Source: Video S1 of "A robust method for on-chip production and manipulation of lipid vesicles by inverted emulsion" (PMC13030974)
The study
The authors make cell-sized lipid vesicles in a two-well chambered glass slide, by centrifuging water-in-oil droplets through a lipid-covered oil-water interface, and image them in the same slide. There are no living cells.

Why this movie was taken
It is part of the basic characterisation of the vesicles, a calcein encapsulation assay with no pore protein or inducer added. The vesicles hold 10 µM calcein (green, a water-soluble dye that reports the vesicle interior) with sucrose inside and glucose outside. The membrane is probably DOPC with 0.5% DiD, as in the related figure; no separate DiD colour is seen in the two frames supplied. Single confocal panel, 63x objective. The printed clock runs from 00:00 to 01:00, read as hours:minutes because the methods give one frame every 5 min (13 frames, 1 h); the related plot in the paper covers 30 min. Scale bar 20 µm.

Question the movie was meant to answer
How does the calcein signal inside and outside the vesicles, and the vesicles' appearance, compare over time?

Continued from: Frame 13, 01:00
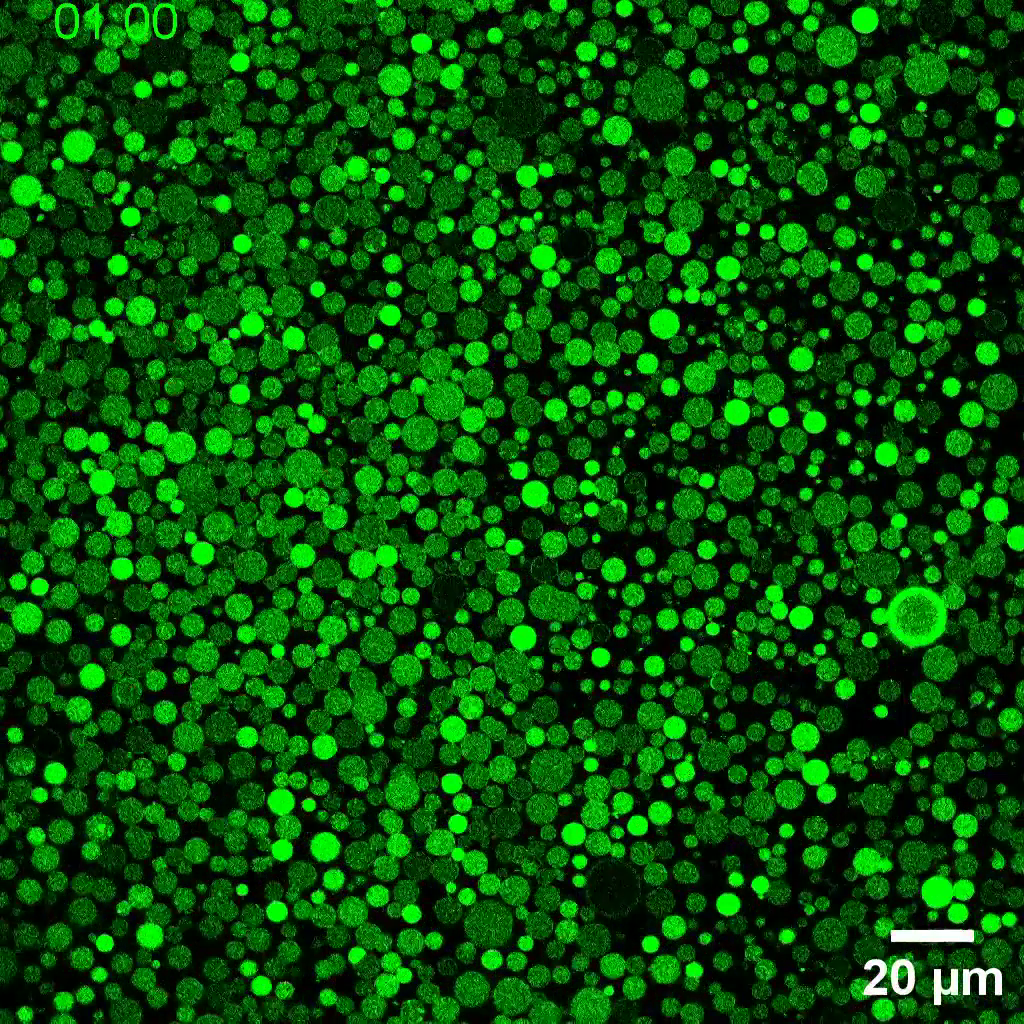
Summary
Each vesicle is a lipid membrane, probably a DOPC bilayer, around calcein and sucrose. Calcein is charged and crosses intact bilayers very slowly, so retained signal reports a working barrier. Sucrose makes the vesicles denser than the glucose outside, which probably holds them in a crowded layer.

At 00:00 about a thousand vesicles are filled but unequally loaded, and the gaps are nearly dark. Vesicles that can be followed brighten by roughly 20% up to 00:20 and only slightly afterwards, without shrinking, so focus, settling or illumination is more likely than dye uptake. The contrast between vesicles and gaps persists to 01:00, with no sign of widespread leakage. Vesicles touch and separate without visible fusion or dye exchange.

The layer rearranges locally, probably through slow flow, Brownian motion and movement through the focal plane. The right half is sparser from the start, and large, nearly empty vesicles stay put. A two-lobed vesicle near the centre persists and rotates throughout. By 00:45 a shelled object enters. It travels about 85 µm by 01:00, keeping its dimmer core.

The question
Calcein stays much brighter inside the vesicles than outside throughout the hour, and most vesicles remain round and separate. The frames at 00:00, 00:20, 00:40 and 01:00 show this directly. The movie answers clearly at the qualitative level: there is no widespread loss of dye, shape or separation.

It answers only partly on rates. The early brightening and saturated vesicles could hide small losses, few vesicles can be followed throughout, and those leaving view might have burst. Dark gaps alone are weak evidence because escaped dye would dilute in the well. For comparison, a companion movie from the study with a reconstituted membrane protein shows one large vesicle losing about 80% of its signal in an hour, so a loss of that size would be obvious here. Its lipid mix and vesicle size differ, so it is not a matched control.

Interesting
1. Vesicles differ strongly in calcein brightness, yet the brightest tenth have the same median diameter (about 5.6 µm) as the rest. Leakage, random encapsulation and bursting are recognised sources of uneven loading in emulsion transfer (PMC13266705); droplet shrinkage could also concentrate dye, although water re-entering after transfer should partly reverse that. The variation is clear, its cause is not. Co-encapsulating a large dextran and imaging droplets before transfer would help: transfer leakage through small defects should lower the calcein-to-dextran ratio, whereas shrinkage should raise both.

2. The shelled object (00:45–01:00) may be one vesicle enclosing another, with two separate dye pools. Confidence is moderate; a thick multilayer or coated droplet remains possible. A z-stack with membrane dye, then bleaching only the core, would test this.

3. Two large, nearly empty vesicles stay within about 2 µm all hour, while large filled vesicles near the top travel 10 to 20 µm between 00:30 and 01:00, suggesting that empty vesicles adhere to the glass. Their immobility is clear, pinning is probable. Leakage before imaging might have emptied them and relaxed their membranes, favouring adhesion, but this is a guess. Imaging their contact areas and repeating on passivated glass would test adhesion.

